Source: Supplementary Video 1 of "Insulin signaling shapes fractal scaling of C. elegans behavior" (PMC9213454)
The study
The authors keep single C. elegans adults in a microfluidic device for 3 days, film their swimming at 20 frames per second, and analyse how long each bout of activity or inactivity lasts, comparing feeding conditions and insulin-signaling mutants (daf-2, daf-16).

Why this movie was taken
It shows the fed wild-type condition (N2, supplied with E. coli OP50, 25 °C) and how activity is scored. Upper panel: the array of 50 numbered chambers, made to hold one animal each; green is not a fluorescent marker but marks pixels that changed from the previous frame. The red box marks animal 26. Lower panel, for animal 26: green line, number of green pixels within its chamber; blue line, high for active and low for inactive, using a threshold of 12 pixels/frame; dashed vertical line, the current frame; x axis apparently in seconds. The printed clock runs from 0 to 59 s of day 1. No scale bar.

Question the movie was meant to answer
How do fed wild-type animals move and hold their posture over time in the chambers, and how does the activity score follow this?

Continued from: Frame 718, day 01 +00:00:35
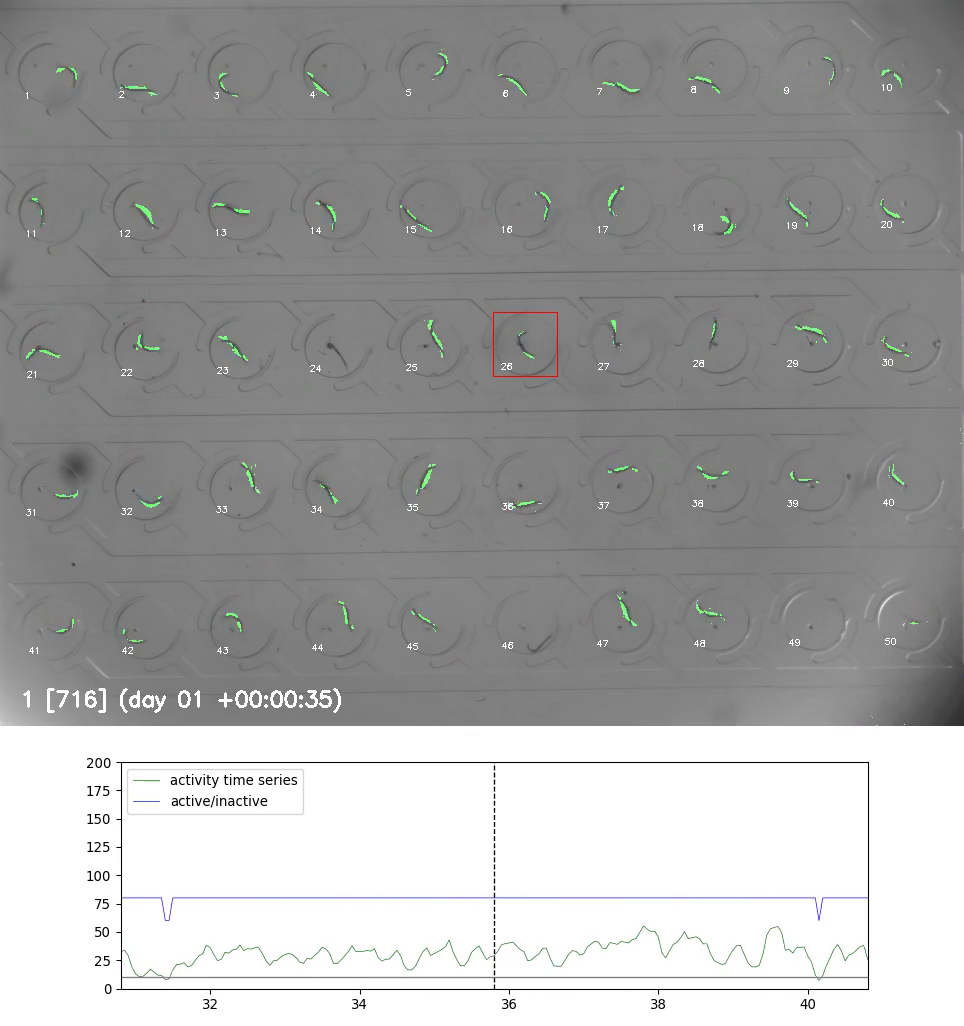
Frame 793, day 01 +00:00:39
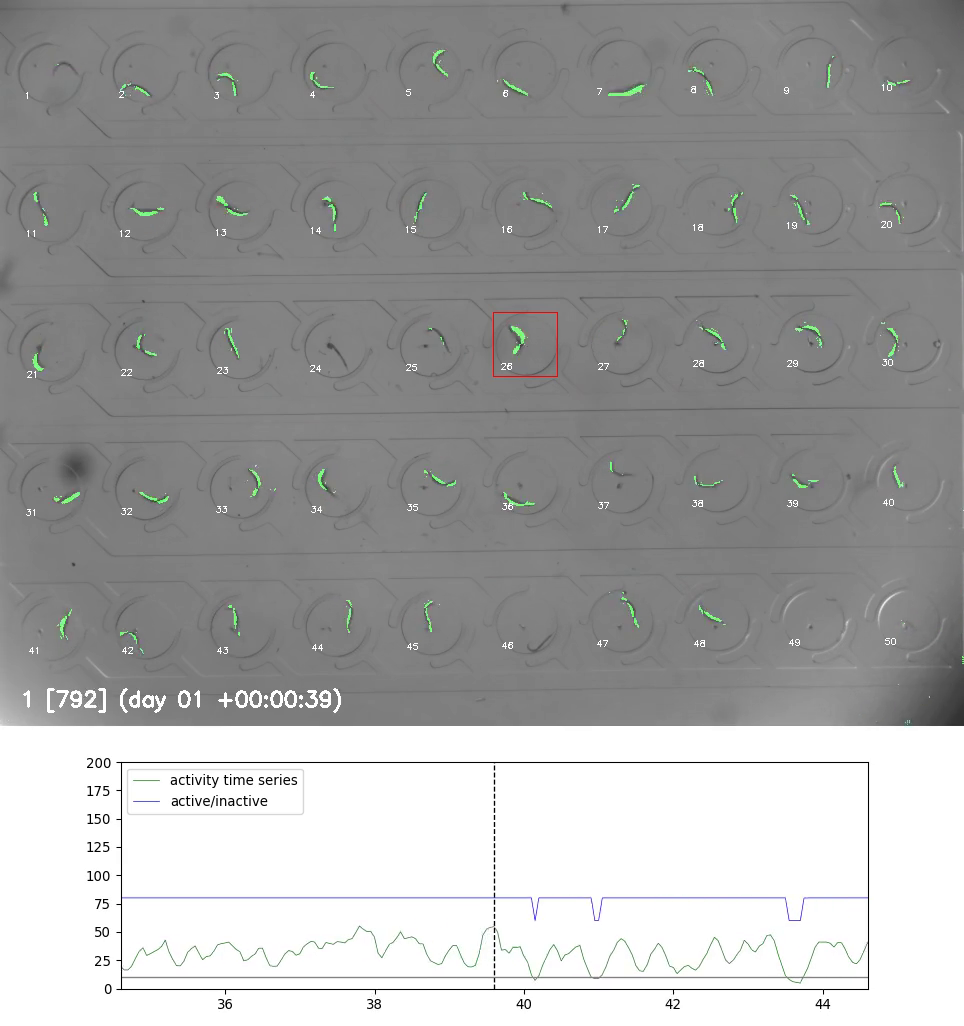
Animal 26 swims more vigorously, with no stop scored in this interval. Its count stays at about 20-55, peaking near 37.8 and 39.5 s, and by 39.6 s it is strongly bent, with broad change along most of its body. The body bends one way, the other way and back about every 0.65 s, so roughly 1.5 strokes per second. That is no faster than in earlier steady swimming, so the higher count probably comes from larger or quicker individual sweeps, through stronger alternating muscle drive. Each stroke contains two sweeps, and the dips at 38.2, 38.8 and 39.3 s fall where the body is fully curved or starting to reverse. The plotted future holds three sub-threshold falls, the longest about 0.2 s near 43.6 s, so brief holds are returning.

Animal 18 now swims without stopping, confirming its full recovery from rest, while 6 moves the other way, with several holds of up to 0.4 s between 36.4 and 38.3 s. Animal 1 is now curved and still, while 25 and 37 move only partly; how long these states will last is unknown. Animal 24 keeps its hook for about 27 s and 46 its bend for nearly 40 s, so both long pauses continue.

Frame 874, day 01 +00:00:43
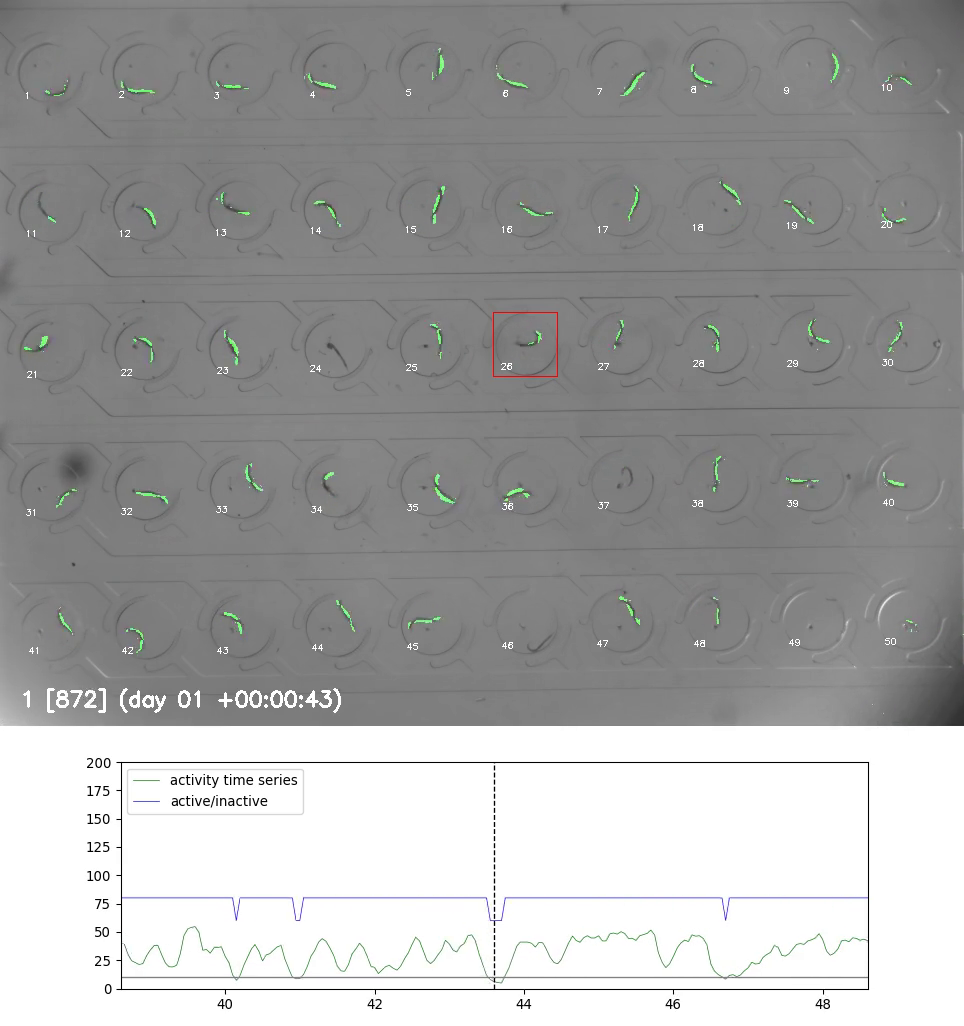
Animal 26 returns to swimming broken by short holds, and this frame catches the longest of the three, about 0.2 s. Its strokes slow to about one per second as it stays bent to one side for longer. It was curved and almost motionless at 40.2 and again at 41.0 s, moved mainly along one half at 42.3 s, then swept its whole body at 43.0 s. Now it is J-bent and scored inactive, yet one half still shows change. The low score can therefore include residual local movement, perhaps because the hold at the end of a bend doesn't reach all body segments at once. The plotted recovery to about 40 by 44 s argues against quiescence; one brief fall follows near 46.7 s.

Animal 37 goes from partial to whole-body movement, then is curled and still from about 43.4 s. Animal 48 also pauses for about 0.5 s near 43 s, so swimmers elsewhere in the array make similar holds. Animals 1 and 25 now move along most of their bodies; 1 was still for only about 0.1 s. Animal 24 keeps its hook for about 31 s and 46 its bend for nearly 44 s.

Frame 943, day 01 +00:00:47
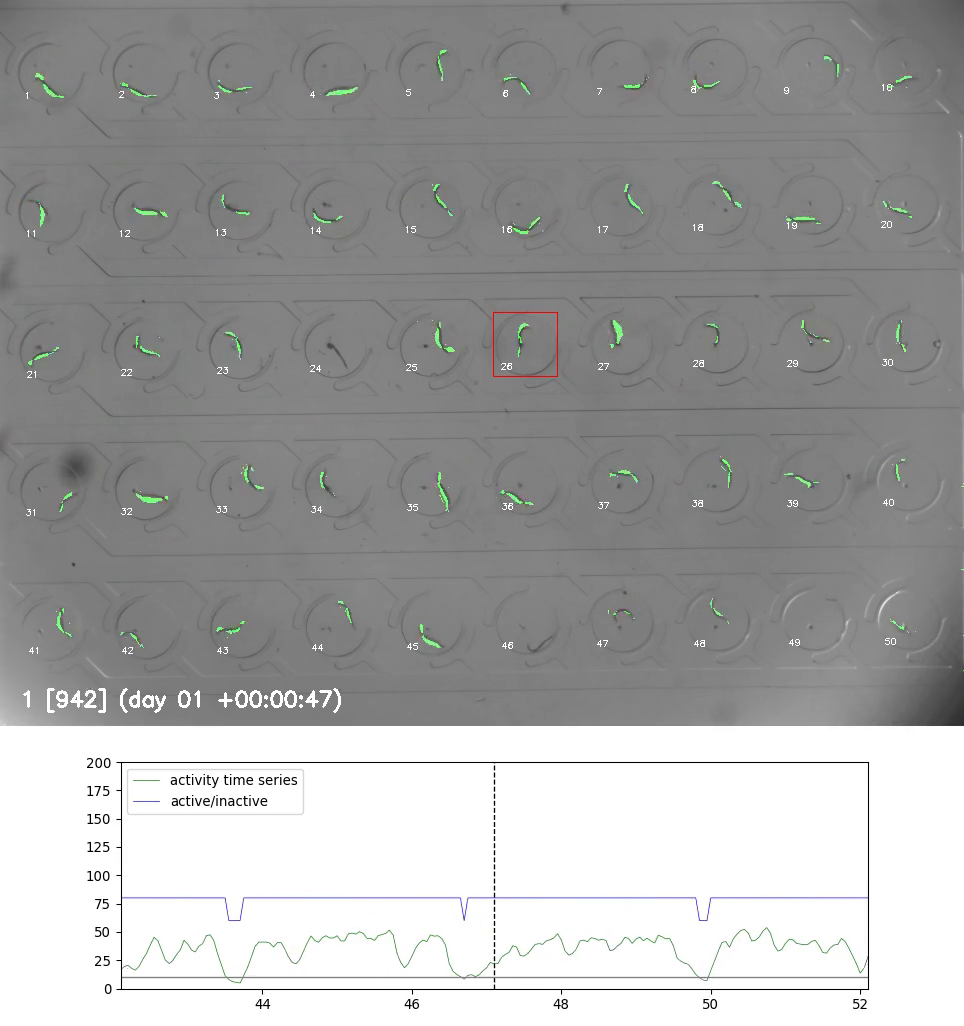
Animal 26 comes out of its 0.2 s hold straight into vigorous swimming, confirming that the low score did not mark quiescence. From about 44.6 to 46.3 s its bends reverse with almost no hold, one full stroke taking about 0.55 s, and the count stays near 42-52 from 44.7 to 45.7 s. It then stays bent mainly to one side from about 46.5 to 47.4 s and barely crosses threshold near 46.7 s. This time recovery is gradual: the count lingers just above threshold and reaches only about 22 at 47.1 s, when the movement lies mainly at its bent end and along parts of the trunk. A one-sided hold can thus last nearly a second while the score marks only a moment of it, so a binary score can understate a slowing. The plotted future holds one more fall, about 0.2 s, near 49.9 s.

Animal 37 uncurls after about 0.5 s and moves along its body. Animal 14 makes separate holds of about 0.2 s near 44.2 and 44.8 s, and 21 is curled and nearly still at 44.6-44.9 s before sweeping again. Animal 24 keeps its hook for about 35 s and 46 its bend for 47 s.

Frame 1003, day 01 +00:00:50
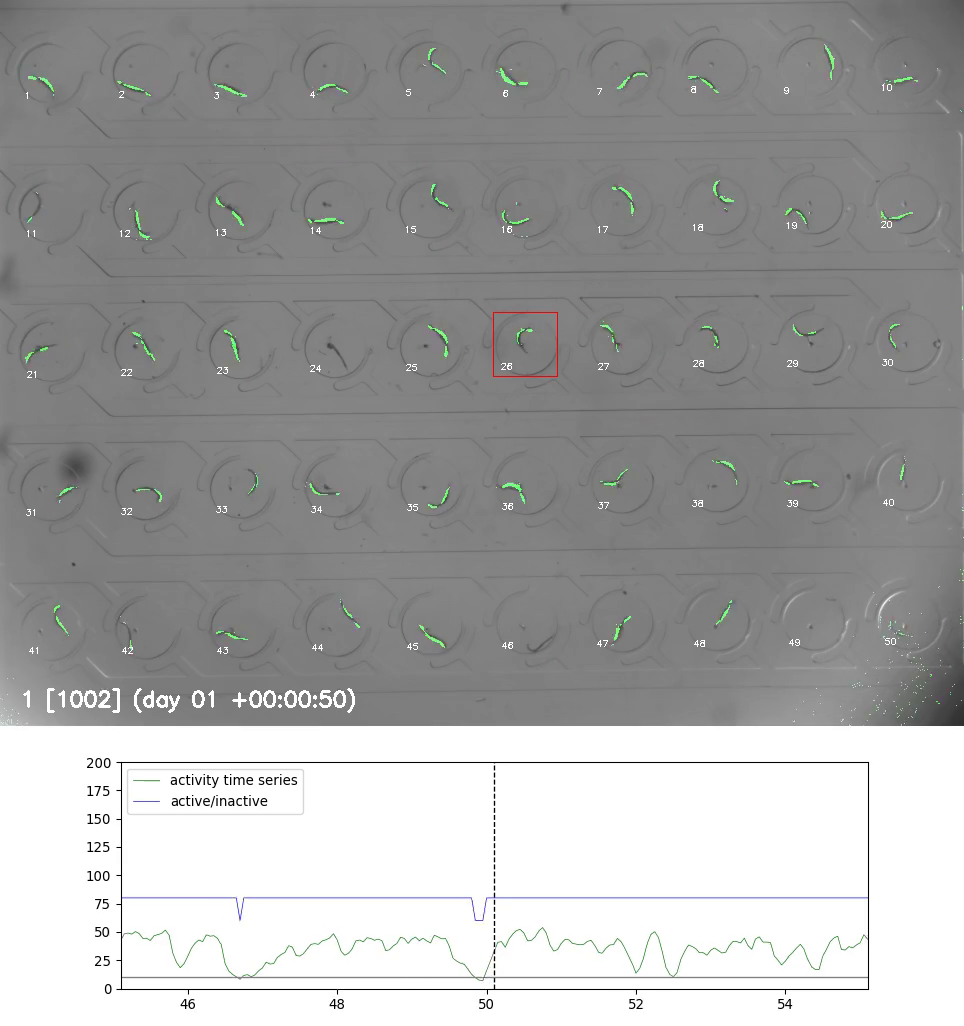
Animal 26 rebuilds its swimming rhythm after the shallow pause, then makes another short hold. Its count climbs in small steps to about 48 by 48 s and stays near 30-46 until 49.4 s. It then sinks over roughly half a second as the body stays bent to one side, is scored inactive for about 0.15 s with one end still moving, and is back above 30 by 50.1 s, when the body is hooked and movement lies mainly at its bent end. This slow wind-down with abrupt restart reverses the earlier abrupt fall with slow recovery, so gradual rebuilding of motor drive isn't a rule; entry into and exit from holds probably vary separately. The plotted future has dips close to threshold but no scored stop.

Animal 21 is again curled and still at 49.1 s but moving 0.1 s later, so it often curls tightly at the end of a stroke without leaving the swimming state. Animal 11 now moves mainly at one end, and 42 changes little; each is at a reversal or a brief hold. Animal 24 keeps its hook for about 38 s and 46 its bend for 50 s. Animal 50 is hard to judge, because its body is faint against a bright chamber and scattered pixel changes extend beyond it.

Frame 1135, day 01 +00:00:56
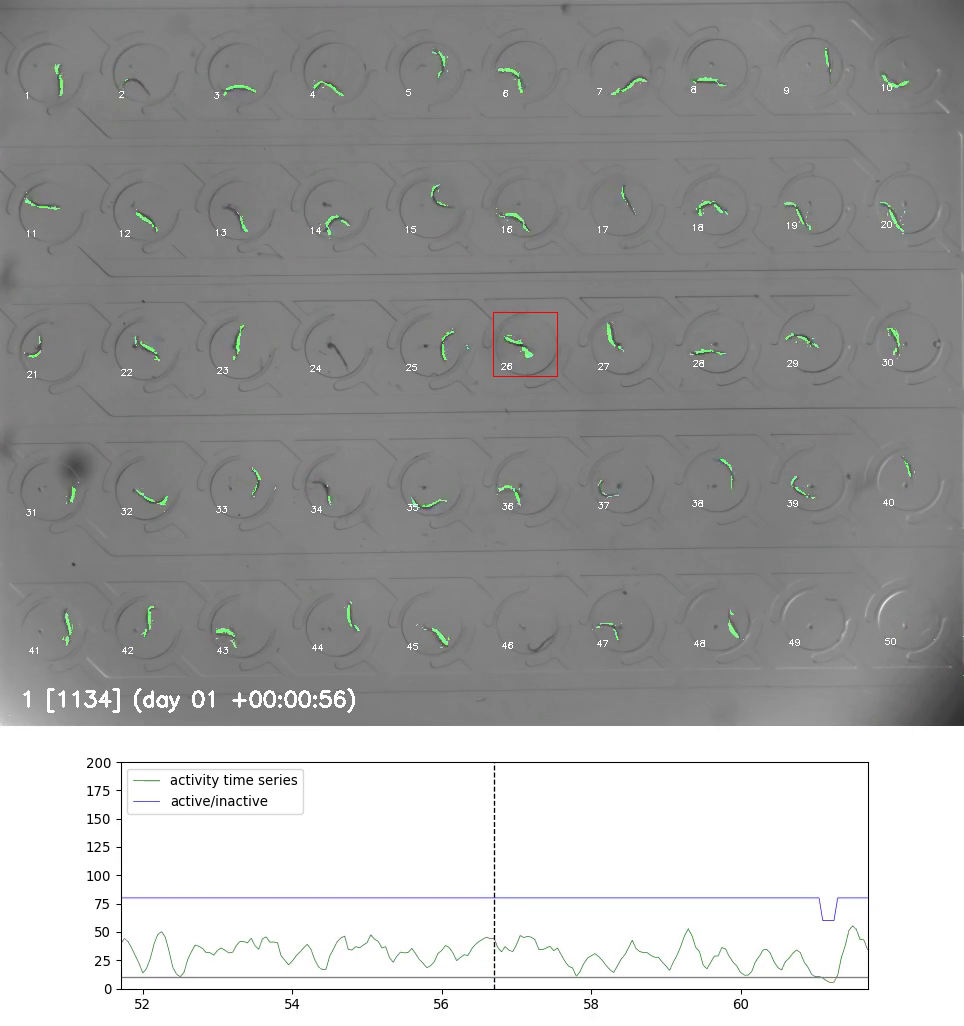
Animal 46 moves for the first time since a faint twitch near 8 s, so it is alive and was resting. At about 53.8, 54.6 and 55.1 s its straighter part shifts in short jerks and bows away from the chamber wall, while its hooked end keeps its bend. That is how 12, 18 and 24 first moved, which suggests motor drive returns to the trunk before the bent end is released. Animal 24 makes only tiny local movements near 54 and 55 s and keeps its hook, now for about 44 s.

Animal 26 swims through this interval without a scored stop. Its count dips to about 16 near 52.0 s, 13 near 52.5 s and 18 near 54.4 s, but recovers within a fraction of a second. The first two dips are half a second apart and fall where the body is bent to opposite sides, fitting successive reversals. The plotted future extends this active bout to about 61 s, making it the longest so far at roughly 11 s. How long a bout lasts may therefore depend on whether a reversal just misses the threshold, as well as on motor state.

Among swimmers, 19 is curled and nearly still for about a second from 52.4 s, and 37 holds for about 0.5 s around 52 s; both then move on. Chamber 50 holds a faint animal that has changed place and shape, so some of its scattered pixel changes are real movement.

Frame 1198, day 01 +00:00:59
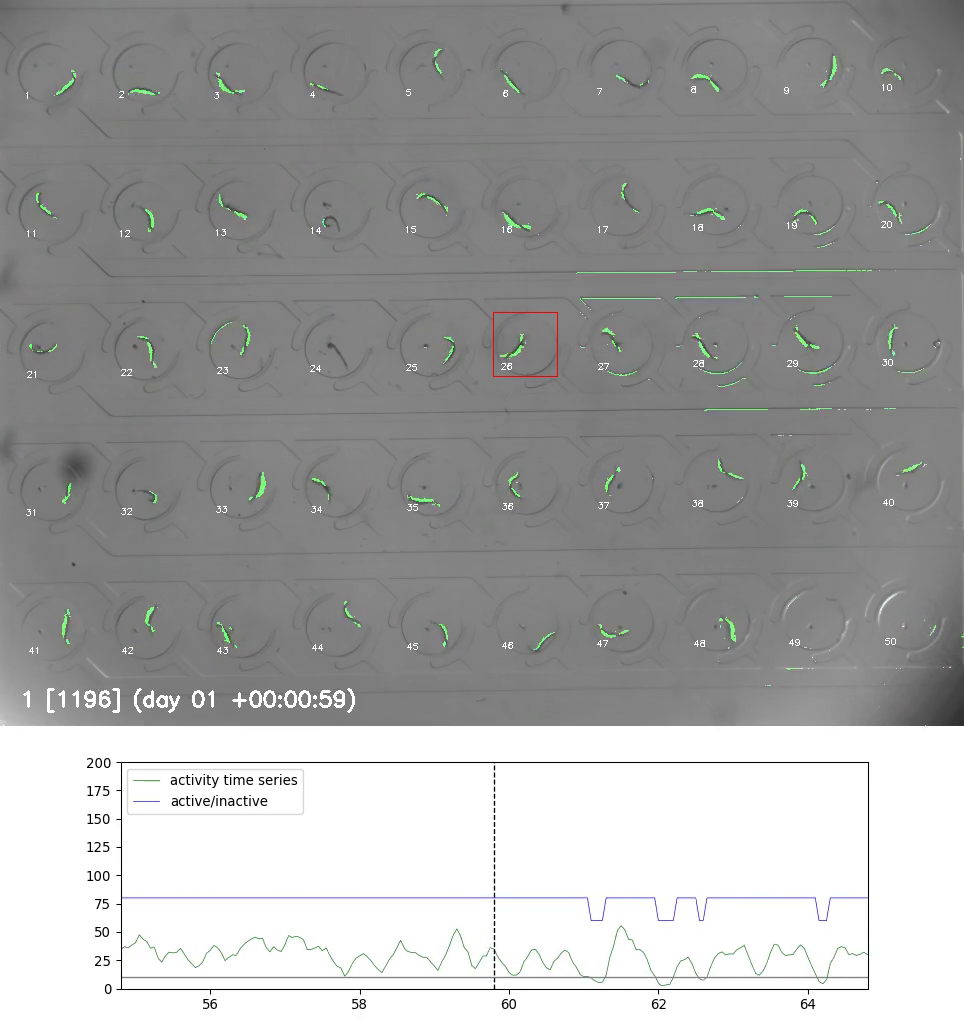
Animal 46 continues to emerge from rest. After about 3 s of stillness its trunk jerks again at 58.5 s and bows into a shallow S by 59.2 s, and at 59.6-59.9 s movement runs along the trunk and reaches the hooked end. Frame jitter marks some chamber walls at the last moment, but the changed shape of the body shows real movement. Quiescence therefore explains its minute-long bend better than death or paralysis. Animal 24 shows no such change and has kept its hook for about 47 s.

Animal 26 keeps swimming. Its body is arched with only thin edge changes at 57.8 s, curves the opposite way at 58.3 s and is arched again by 58.8 s. This stroke takes almost a second, against about 0.6 s in its fastest swimming, because it lingers at each extreme; the count dips at both 57.8 and 58.3 s, as expected if motion slows while contraction passes between dorsal and ventral muscle. A vigorous sweep follows near 59.3 s. No stop is scored before 61.1 s, but four brief falls then cluster by about 64.2 s, the longest about 0.25 s, so holds are returning.

Animal 32 stops in a curved posture from 59.0 to 59.6 s before restarting at its bent end. Animal 37 is curled and still around 58.5-58.7 s and swimming again by 59.3 s, while 14 ends curled with movement mainly at one end.

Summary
In swimming worms generally, motor neurons drive dorsal and ventral body-wall muscle alternately, and stretch feedback helps carry each bend along the body. Here, most fed N2 adults kept bending one way and back near one place for the whole minute, at about 1.2-1.9 strokes per second (median about 1.6), while each animal switched state independently.

Animal 26 remained a swimmer. Its count was mostly about 20-55. It stroked about 1.6-1.7 times per second in its steadiest early swimming but only about 1.0-1.1 when it lingered at the end of bends. Thirteen falls below threshold, each 0.05-0.2 s, interrupted it: at 8.5, 9.9 and 19.7 s, four at 22.6-28.5 s, one at 31.4 s, and five at 40-50 s. It then stayed active to a plotted 61.1 s.

Other animals rested longer, typically with a straight trunk and one hooked end. Animals 12, 16 and 18 passed from stillness or partial movement through bursts to continuous swimming by about 27, 30 and 35 s. Animal 45 rested from about 25.3 to 30.4 s. Animal 24 moved in bursts until about 12 s, then kept one hooked posture to the end. Animal 46 kept its bend for nearly 54 s, then began to move its trunk.

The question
The movie answers this partly. Fed animals mostly alternate bends continuously, with brief curved or curled holds; a few keep one bent posture for tens of seconds. For animal 26 the score follows movement well: high through 11-17 s, with short drops that match low pixel change, usually in a curved body. The 43 s frame shows residual movement in one half while scored inactive, and near 47 s a one-sided bend lasting almost a second is scored inactive for only about 0.05 s. The score therefore reports whole-chamber motion, not posture or motor state. Only animal 26's score is plotted, so scoring of long rests goes untested, and one minute of one condition cannot show effects of feeding or insulin signaling.

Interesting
1. Leaving rest looked graded and regional. In 12, 18, 24 and 46 the straighter part moved first while the hooked end kept its bend; 12 and 18 then coiled and paused on the way to full swimming, and 24 fell back into rest. Confidence is good for the pattern in these few animals and low for the cause. Which end is hooked is unknown. Midline tracking with head-tail identity, combined with motor-neuron calcium imaging, would test whether drive returns region by region.

2. Animal 26's brief holds cluster, separated by steady runs of 8-11 s, and its strokes slow in the same periods. They resemble the brief motionless bent "posing" described in swimming worms (PMC7478975). One candidate is the RIS neuron, whose activation freezes posture while muscle tone is kept (PMC6736843); alternatively, slower reversals may simply graze the threshold. Confidence is moderate for the pattern and low for the cause. RIS imaging or ablation, varied thresholds and posture-based scoring would test it.

3. Animals 24 and 46 held hooked postures for about 47 and 54 s despite food and active neighbours. Resting worms in liquid are known to keep a sharply bent posture (PMC7478975), and the movement seen in both argues for reversible rest over death, though poor health is not excluded. A mechanical or light stimulus and longer tracking would test it.

